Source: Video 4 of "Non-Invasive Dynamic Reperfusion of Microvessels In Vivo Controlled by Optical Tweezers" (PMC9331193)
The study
The authors focus a 1064 nm infrared laser through the skin of the ear (pinna) of living, anaesthetised 8-week-old Kunming mice. They place the optical trap at capillary branch points and test how trap position and laser power affect the passage of red blood cells.

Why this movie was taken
It gives a close view of red blood cells at the trap, for a physical model of the trapping force and the drag of the blood flow. It is label-free grey-scale transmitted-light imaging, single panel, 60x water-immersion objective, camera 20 frames per second. The white '+' marks the trap position. No vessel branch is labelled. Laser power and depth are not stated for this clip; the trap is presumably on, but no label says so. Scale bar 5 µm. The clock runs from 00:00 to 09:54, probably seconds and fractions of a second, but the format is not explained.

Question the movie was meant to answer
How do red blood cells move, and what shape do they have, as they pass near the trap position?

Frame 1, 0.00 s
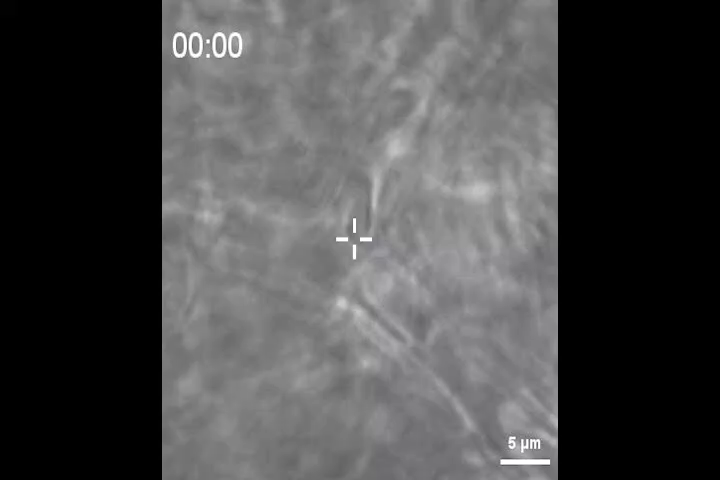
The system is a capillary branch point in the skin of a living mouse ear. A thin endothelial tube with its basement membrane, set in collagen-rich dermis, carries red blood cells driven by the arteriovenous pressure difference. Mouse red cells are flexible discs about 6 µm across, with no nucleus and a spectrin-supported membrane, so they can fold or stretch to pass through narrower capillaries in single file. At a fork, cells usually favour the faster-flowing branch. The experiment adds an optical force: haemoglobin-filled cytoplasm has a higher refractive index than plasma, so the focused laser draws a cell toward its focus while plasma drag pushes it onward. The balance should decide whether a cell passes, slows or stays.

At this moment, refraction at cell and vessel edges suggests three red cells close to the fork. One probably lies squeezed lengthwise in the narrow neck above the trap, a round-topped body 2–3 µm wide that begins beside the focus and reaches about 6–7 µm beyond it. A second outline follows farther up the neck, and a third fills the mouth of the oblique vessel below the trap, lying along its wall. One still frame cannot show flow direction, or whether the cell beside the focus is held or merely passing.

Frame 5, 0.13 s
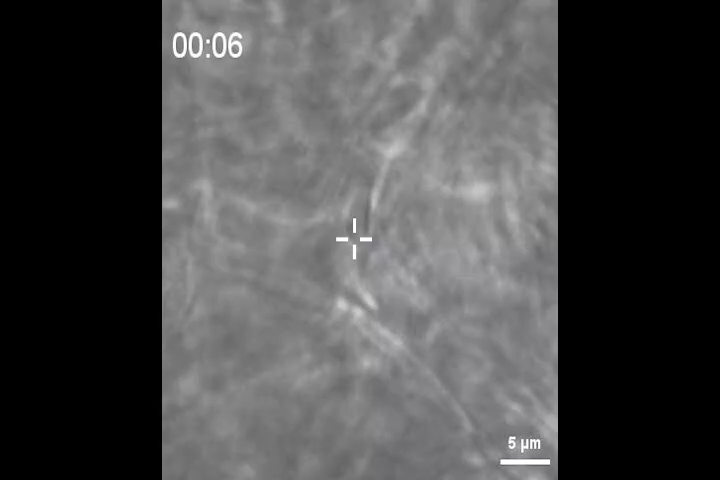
A red cell is entering the fork from the oblique vessel. The bright edge inside that vessel is the cell's own margin: its far end, the rear, draws about 5 µm toward the junction in successive steps, while the long line beside it, the endothelial wall, stays put. The body rounds the lower corner just below the trap, trailing a bright tapering tail, as expected of a soft disc pulled round a bend by plasma. Blood in the oblique vessel therefore runs toward the trap, making it a supply.

In the neck above the trap, the near cell still begins at the focus and its front gains only about 0.5 µm, while the cell ahead of it moves away by 1–2 µm. The gap between them is a strip of plasma. Carrying a cell away while its follower's rear stays at the focus would fit optical retention, but 0.1 s is too short to call it holding.

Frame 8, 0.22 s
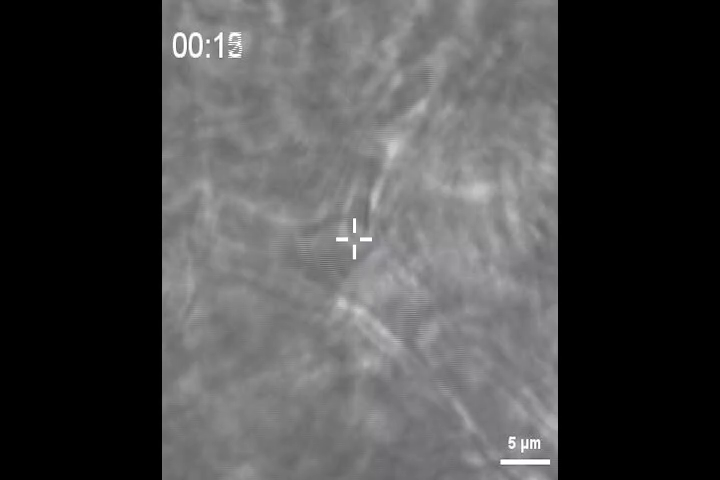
The red cell from the oblique vessel swings past the trap into the branch on the opposite side. Its pale, rounded front, outlined by a dark rim, bulges into that side branch by about 1–2 µm per step, and its tail runs back to the lower corner of the junction before slipping off it by 00:12. The rim and the tail move together as one body, so this is very probably a single soft cell bent around the corner, rather than a plasma gap between two cells. The darker area left below the trap as the tail passes is probably open lumen and the cell's trailing shadow.

This cell turns away from the neck while another still occupies its entrance, so local resistance there may steer it; one passage cannot show that. Faint shading far out in the oblique vessel is probably the next cell on its way.

The latest frame blends two moments, which blurs the margins. The cell slides past within a few micrometres of the focus without stopping there.

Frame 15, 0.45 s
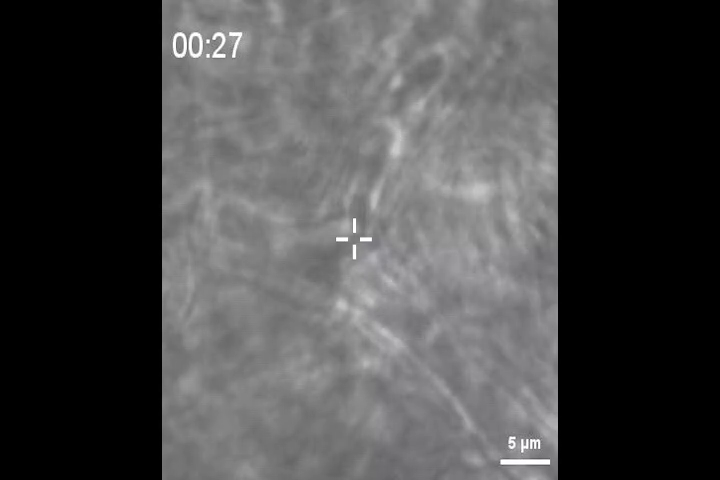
The cell that turned into the side branch now lingers in its mouth. By 00:15 it lies stretched along the branch, 6–8 µm from its front to the focus; its upper edge still runs back almost to the trap, and through 00:27 its front barely advances. The membrane may be held near the focus by the laser, but cells also pause at forks without any trap, hung between two outlets (PMC11480766).

Behind it, the next red cell reaches the mouth of the oblique vessel. Its rounded, loop-like outline is clear at 00:21–00:24, then breaks into stripes as it meets the junction, as expected of a soft disc folding against the corner and the cell ahead.

In the neck, the cell beside the trap still begins at the focus while its front creeps from about 10 to 11.6 µm beyond it, well past a mouse red cell's resting diameter. Front and rear are therefore moving at different speeds: the cell is being drawn out between something retaining its rear and plasma pulling its front. A narrow entrance could contribute as well as the laser.

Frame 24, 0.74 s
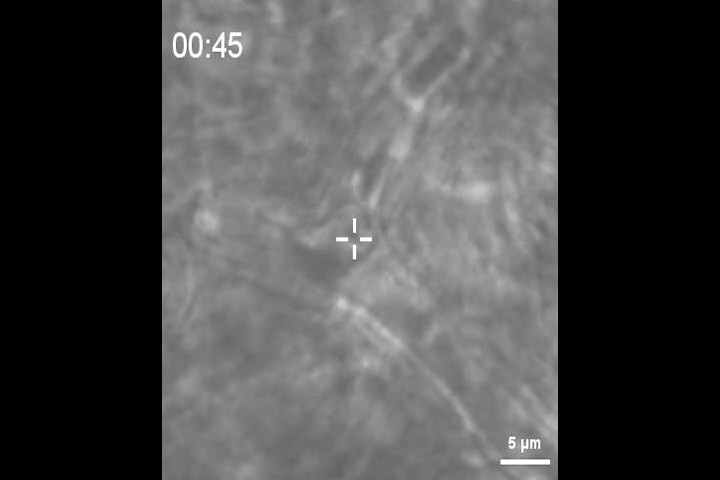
Three cells change places at the fork almost together. The stretched cell in the neck slips free: its rear leaves the focus at about 00:36–00:39 and closes roughly 3.5 µm beyond it by 00:45, when the cell is still nearly 11 µm long. The cell lingering in the side branch also moves off, its closed oval outline carried to about 8–15 µm from the trap. The follower from the oblique vessel takes over the fork.

From about 00:39 this follower straddles both outlets, with a pale tongue reaching 4–5 µm into the side branch and a low dome arching over the focus toward the neck. Its soft membrane is probably being divided between two streams, the usual picture of a cell lingering at a fork, here with an optical pull that could also hold it in place.

The follower arrives just as the neck cell leaves, so a push or pressure change from behind could have helped, as could growing drag on the stretched body. The parallel-sided capsule about 2 µm wide farther up the neck is the preceding cell, still moving away.

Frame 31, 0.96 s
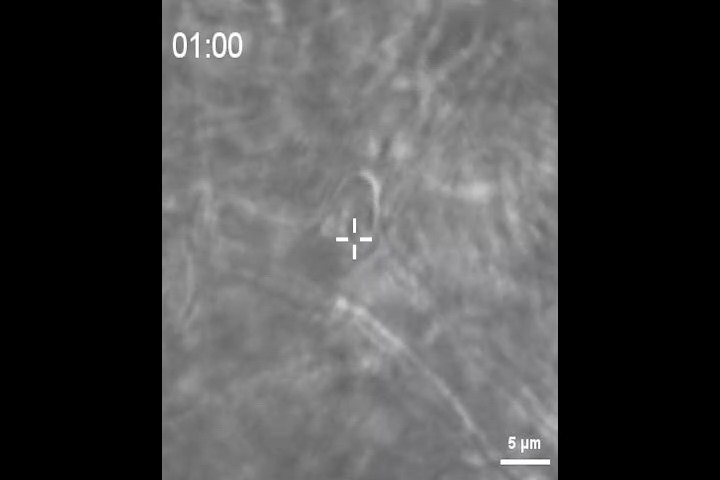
The straddling red cell commits to the neck. Its smooth, rounded front rises from the focus and advances about 2–3 µm to roughly 6 µm beyond it by 01:00, while the pale tongue it had in the side branch shrinks back toward the focus over the same steps. One deformable body is probably being drawn out of one outlet as its front is pulled into the other, its membrane rounded by plasma pressure and the narrowing lumen. With the released cell leaving by the same path, the neck is clearly an outflow.

The released cell ahead keeps a closed rear, which moves from about 3.5 to 7.6 µm beyond the focus, and it shortens from nearly 11 to about 9 µm. That fits the spectrin network gathering the membrane in once the rear is no longer held, though a roomier lumen would do the same.

The clock steps by three and rolls from 00:57 to 01:00, suggesting sixtieths of a second at 20 frames per second. The new front then moves at roughly 10–12 µm/s and the released rear at about 16 µm/s. Both are slow for capillary flow in other studies, but optical drag, natural slow flow and squeezing remain indistinguishable here.

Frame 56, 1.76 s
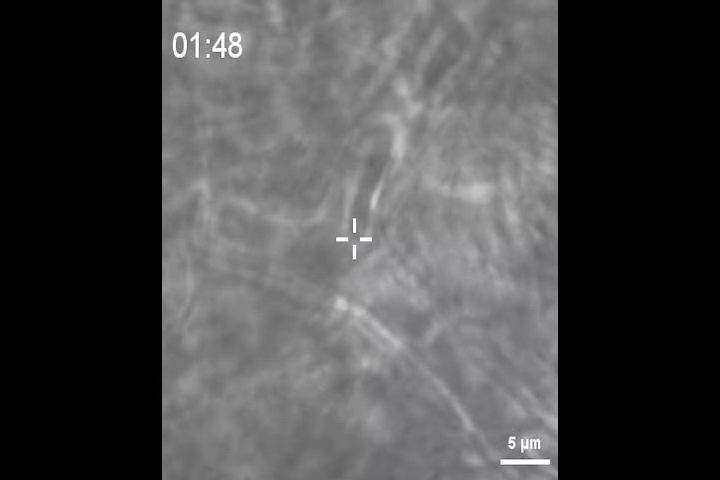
The red cell in the neck is being drawn out lengthwise, its rear still at the trap. Between 01:00 and 01:15 its blunt dome narrows and its two sides become nearly parallel, 2–3 µm apart, both reaching back to the focus. The front never stops: it creeps from about 6 to 12 µm beyond the focus by 01:48, roughly 7 µm/s if the clock counts sixtieths. The cell thus reaches about twice a mouse red cell's resting diameter, which means real stretching of membrane and spectrin skeleton between a retained rear and plasma dragging the front.

The preceding cell travels on at about 10 µm/s, and the plasma gap between the two opens from 1–2 to about 4 µm, so flow along the neck continues. Slow flow alone would carry front and rear together. Something near the focus is therefore holding the rear: optical pull is plausible, although friction in a tight neck entrance could do the same.

The dark area by the lower corner barely changes and takes no part in the stretch, so it is probably open side-branch lumen.

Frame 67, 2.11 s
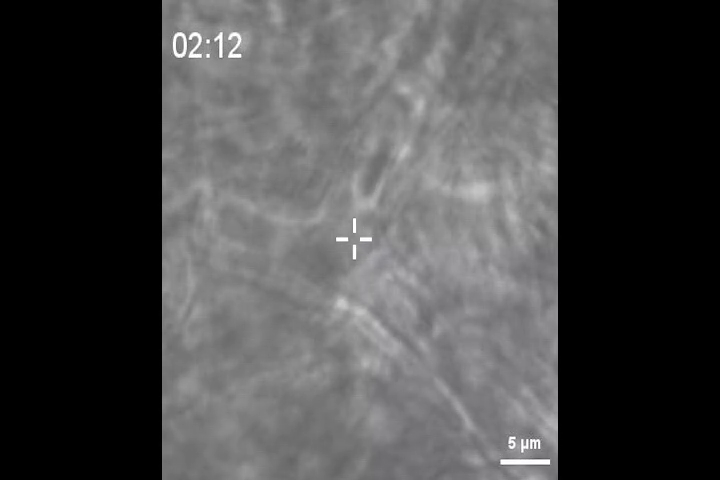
The stretched red cell comes free of the trap region. Its front creeps to about 13 µm beyond the focus by 02:03 while the rear thins beside the trap; its two bright sides then converge and, between 02:06 and 02:12, join in a smooth, rounded end 3–4 µm beyond the focus. The cell is still about 11 µm long just after release, so it slips loose as a stretched capsule; recoil of the spectrin skeleton has only begun. Rising membrane tension or drag overcoming an optical hold would explain the sequence, but so would a snag at the neck entrance or a change in flow.

Dark material by the lower corner stays behind, confirming that it was not part of this cell.

In the oblique vessel, another red cell enters from far out at about 02:00 and runs toward the junction at roughly 50 µm/s if the clock counts sixtieths. It is still several micrometres short of the trap when the stretched cell lets go, so no contact from behind is needed for release, though a pressure change ahead of it is possible. Supply flow is clearly much faster than the creep of the retained cell.

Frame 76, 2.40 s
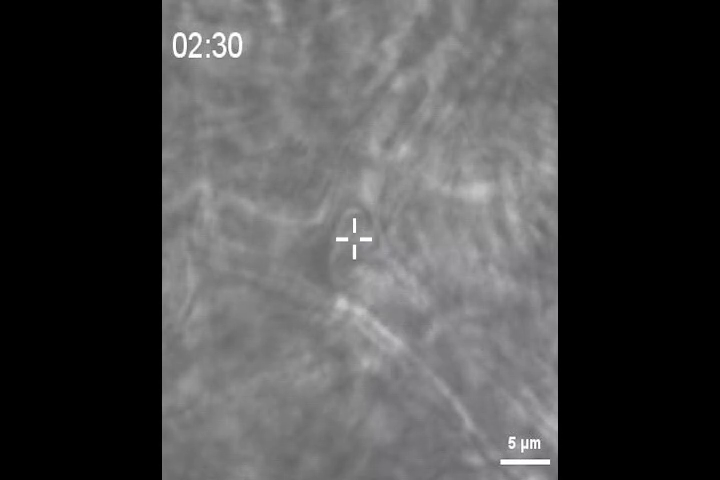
A new red cell crosses the junction from the oblique vessel to the trap, now strongly supporting that vessel as the supply and the neck as an outflow. Its rounded front emerges about 5 µm short of the focus at 02:15, sweeps past the lower corner, and by 02:30 an oval outline about 4 µm wide and 8 µm long encloses the focus. If the clock counts sixtieths, the front averages roughly 30 µm/s, faster than the earlier entry. The narrow loop broadening into an oval fits a soft membrane relaxing in the wider fork while turning.

Meanwhile the previous cell, initially slow, travels about 5 µm farther up the neck, leaving a pale gap, probably plasma. Their near-simultaneous movement suggests flow resumed along this route, so pressure change or clearance of a snag competes with optical release as the explanation. The trap has not evidently arrested the new cell yet.

The dark material beside the corner is bypassed, so it may be side-branch lumen or a lodged cell, rather than one waiting for the neck.

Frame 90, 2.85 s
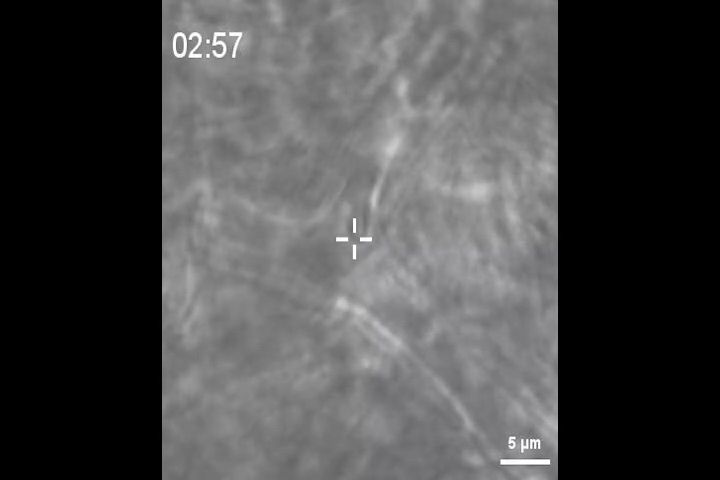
The new red cell squeezes into the neck with its rear still beside the trap. Its tail leaves the lower corner and a pale fold curls beside the trap by 02:39. Its front then forms a dome leaning against one wall, with the fold drawn up behind it. This fits a soft disc folding lengthwise as the lumen narrows, while its spectrin skeleton keeps the membrane continuous.

The front gains about 3 µm by 02:54, roughly 8 µm/s, against about 30 µm/s across the fork, and by 02:57 lies nearly 8 µm beyond the focus, while the body still reaches back to it. The slowing could reflect optical pull or resistance to squeezing.

The preceding cell moves on and the plasma gap behind it lengthens to about 7 µm, so flow ahead continues. Flow in the other outlet continues too: a small pale body of about 2 µm, perhaps a platelet or other small particle, slides away from the trap along the side branch at roughly 30 µm/s. The dark material by the corner persists while this passes, making open side-branch lumen more likely than a waiting cell.

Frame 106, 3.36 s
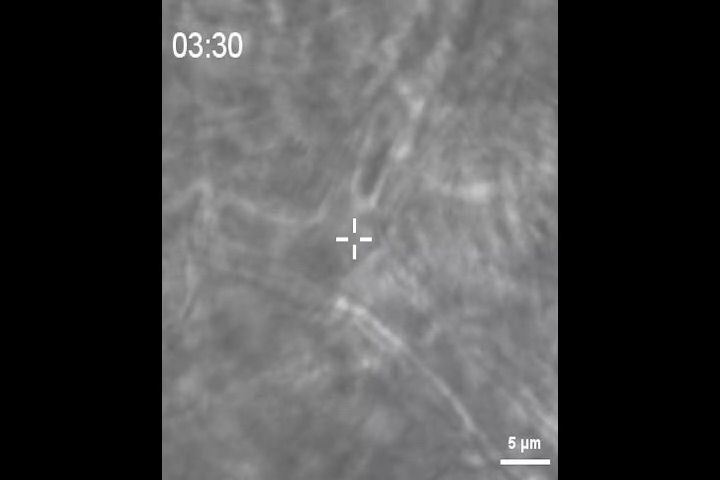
The second red cell repeats its predecessor's delay at the neck entrance. By 03:06 both sides are visible as nearly parallel edges about 2 µm apart, still open toward the trap, and they barely shift through 03:24. Meanwhile the rounded far end creeps on, from about 8 to nearly 13 µm beyond the focus, roughly 11 µm/s if the clock counts sixtieths. The cell is therefore stretched between a delayed rear and plasma dragging its front, to about the same extent as its predecessor just before release.

Between 03:24 and 03:30 the sides join in a smooth, rounded rear 3–4 µm beyond the focus, leaving a slender capsule about 10 µm long. That abrupt step, about 0.1 s, fits a thinned rear slipping free, with the spectrin skeleton then starting to gather it in.

Two cells delayed at the same place, and let go at a similar length, favour a fixed local resistance, either the optical trap or the neck itself. No follower appears in the oblique vessel, so a push from behind is not needed for release.

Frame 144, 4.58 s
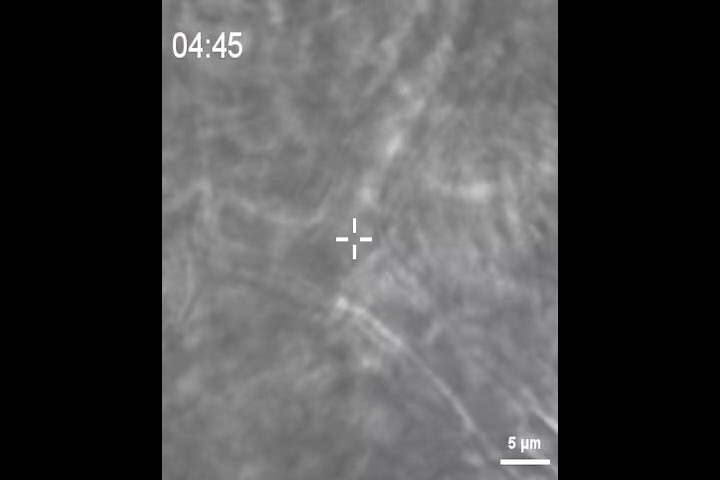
The second red cell travels away up the neck and leaves an empty, plasma-filled lumen. Its rear moves about 6 µm from 03:30 to 03:54, then carries on at much the same pace until the cell leaves the visible neck at about 04:36. If the clock counts sixtieths, that is a steady 14–16 µm/s, without a late acceleration. The stretched body shortens from about 10 to 8 µm within the first 0.4 s and broadens into an oval about 4 µm wide, as expected when the spectrin skeleton relaxes, although a roomier lumen would also let it widen.

The steady speed after release, faster than the 7–11 µm/s creep of fronts whose rears were delayed, gives a local estimate of how fast cells travel here when nothing retains them.

From about 04:36 to 04:45 the neck is unchanging and no cell sits at the focus. The bright patches that remain are wall or lumen features uncovered by the passing cells. The dark corner material also persists, favouring side-branch lumen. Plasma may still flow, but without cells its motion is invisible.

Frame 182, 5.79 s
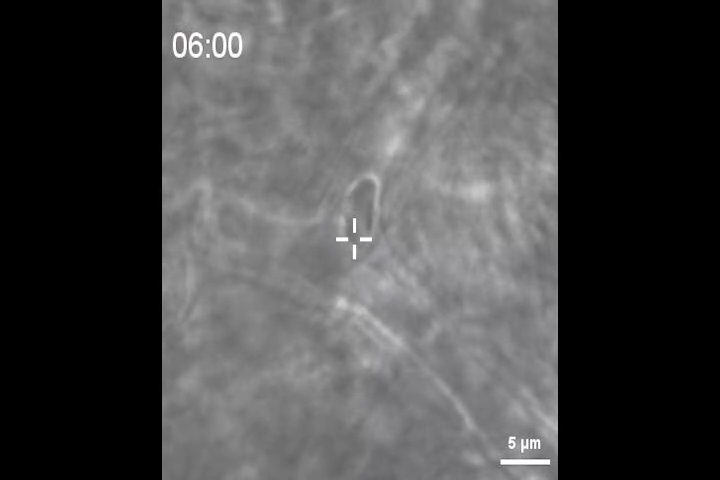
A third red cell crosses the junction from the oblique vessel and slows where its two predecessors did, with its body still overlapping the trap. It comes in from the far oblique vessel at about 04:57, at roughly 40 µm/s if the clock counts sixtieths, and shows a long, narrow outline in the vessel mouth by 05:12. By 05:33 its front lies about 4 µm beyond the focus, while a tapered tail trails toward the lower corner. The front covers the fork at roughly 25 µm/s, then falls to about 8 and finally 5–6 µm/s by 06:00.

The tail meanwhile collapses into a pale lobe beside the focus, so the soft disc is probably folding as its rear gathers there. Its front becomes a smooth dome with nearly parallel sides about 3 µm apart, open toward the trap, and the cell is probably stretching between a retarded rear and plasma drag.

No cell is visible just ahead in the neck, so a queue is unlikely to explain the slowing. Optical pull and resistance to entering the neck remain inseparable, and a full stop is not yet shown.

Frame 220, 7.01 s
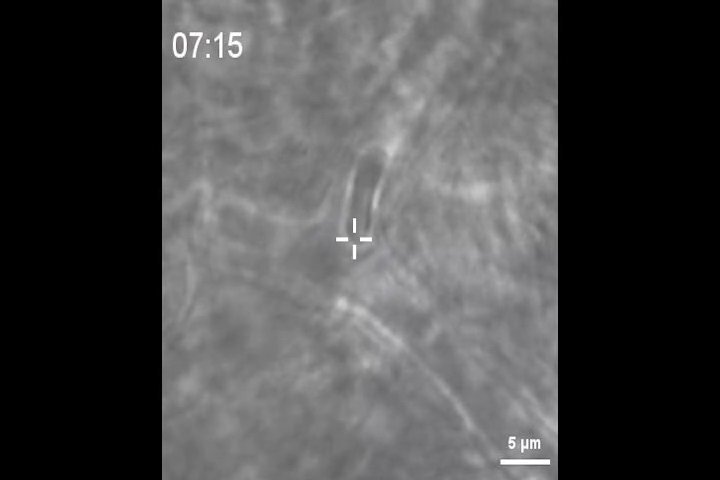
The third red cell is now being drawn out lengthwise while its rear stays at the trap. From 06:00 to 07:15 its front creeps from about 6.2 to 9.5 µm beyond the focus, but both sides still reach back to the focus and no closed rear appears. If the clock counts sixtieths, the front averages 2–3 µm/s, slightly faster near the end. The dome narrows into a slender, nearly parallel-sided sleeve, longer than a mouse red cell's usual 6 µm diameter, so the spectrin network is probably being extended as well as folded.

Flow past the fork has not stopped. A faint body of 1–2 µm, perhaps a platelet, leaves the trap region and slides about 10 µm along the side branch at nearly 20 µm/s. A second comes down the oblique vessel at about 40 µm/s from 06:24 and reaches the trap at about 06:51; it is not seen to leave, and a small dark spot persists behind the held cell's rear. It may have been caught there, by the laser or against the cell.

So the rear is retained while the supply runs many times faster than the cell's front. Optical holding fits; wall adhesion or a tight entrance remains possible. No other red cell arrives, so a push from behind is unlikely to drive the stretch.

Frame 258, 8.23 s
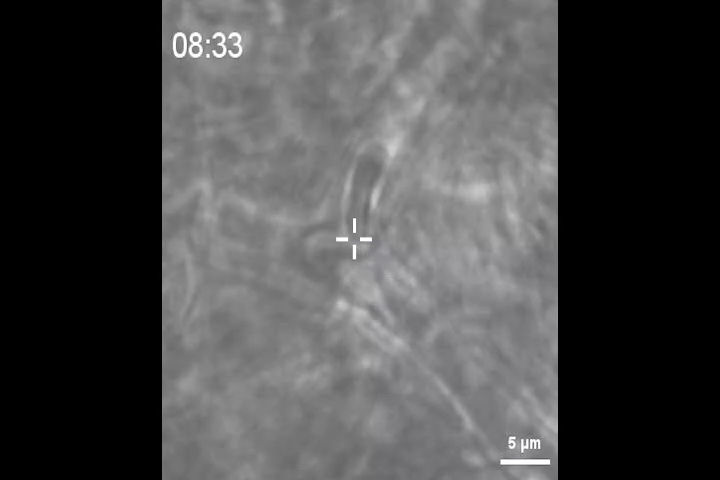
The third red cell remains held, and two more arrive behind it in close tandem. The held cell's front gains about 0.4 µm by 07:36 and stands still, then draws back by roughly 0.3 µm at 08:15–08:27, as the newcomers fill the fork, before recovering. Such a small recoil would fit an elastic body whose drag briefly falls, so optical pull, membrane tension and wall friction together almost balance plasma drag.

The leading newcomer enters the far oblique vessel at about 07:45 at some 40 µm/s if the clock counts sixtieths; the second follows nose to tail, and both crowd the vessel mouth by 08:21, the leader slowing there. By 08:33 the leader's rounded lobe curls about 5 µm beyond the focus into the side branch, replacing the uniform dark material there, while the second cell fills the corner behind it with a tapering tail.

The occupied neck probably carries less flow, so the leader bends into the easier route. This strengthens the reading of the dark region as open side-branch lumen, but its complete passage is not yet shown. The newcomers have not dislodged the held cell so far.

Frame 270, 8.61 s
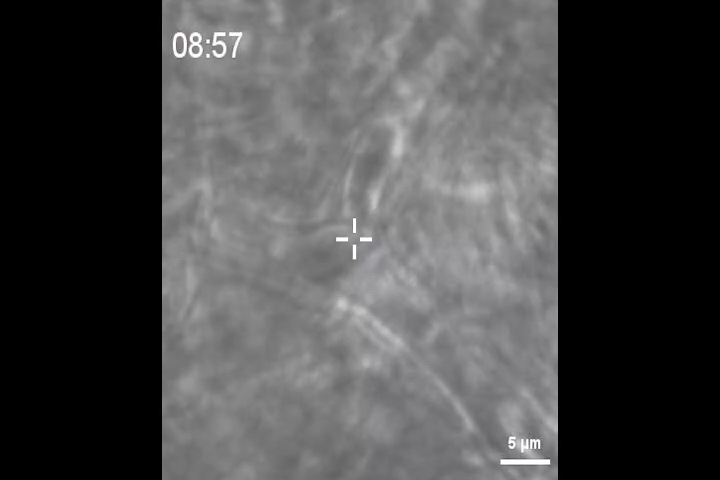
The two newcomers both turn into the side branch while the third cell is still stretched at the trap. The second cell's tail slides off the lower corner between 08:36 and 08:45. By 08:57 two outlines lie end to end along the side branch: the farther one, probably the leading fourth cell, spans about 8–15 µm from the trap and is moving away; the nearer one, probably the fifth, reaches about 8 µm into the branch with its rear end still at the focus. The fork thus sends newcomers away from the occupied neck, probably because the retained cell raises resistance there, and the fifth now lingers beside the same focus.

The third cell yields meanwhile. Its front, nearly still before, advances steadily from 08:33, gaining about 2 µm to almost 12 µm beyond the focus, around 5 µm/s if the clock counts sixtieths. Its far part looks broader than the part near the trap, consistent with plasma drag pulling the body into roomier lumen while a thinning rear is retained. The advance starts as the newcomers press into the fork, so crowding or a pressure change may help; gradual loss of grip is the alternative.

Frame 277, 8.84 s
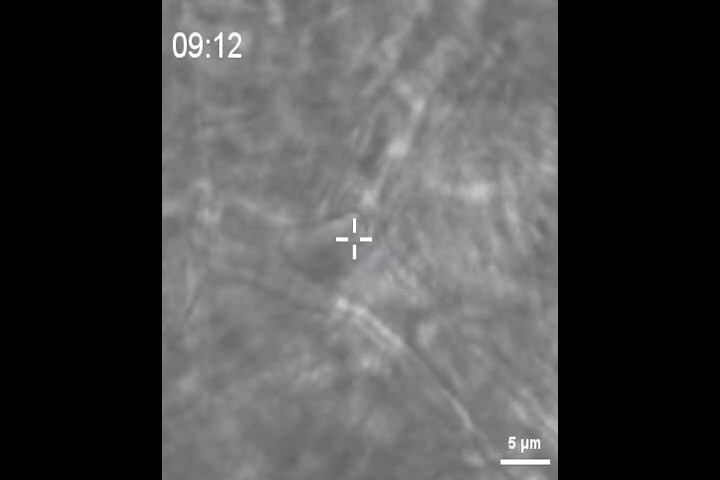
The third red cell slips free of the trap after about 3.6 s beside it, if the clock counts sixtieths. Its side edge, which still reached back almost to the focus at 09:00, vanishes by 09:03; the dark body's rear then moves from about 2 to 5 µm beyond the focus by 09:12 as its front reaches nearly 15 µm, so it leaves as a body about 10 µm long. Its front stood about 12 µm out when it let go, an extension like those of the earlier stretched cells. This fits drag finally exceeding the hold on a thinned rear.

The fifth cell touches the trap throughout. It lies in the mouth of the side branch, about 8 µm long, with one end at the focus, and a pale band along its upper edge strengthens toward the neck as the third cell leaves. A push or displacement by this neighbour therefore cannot be excluded. The fourth cell moves off: a bright patch passes about 15 µm along the side branch at 09:00, travelling at roughly 30 µm/s.

At 09:12 a dark streak and a small pale lobe appear in the oblique vessel, about 12 µm short of the focus, probably a sixth cell.

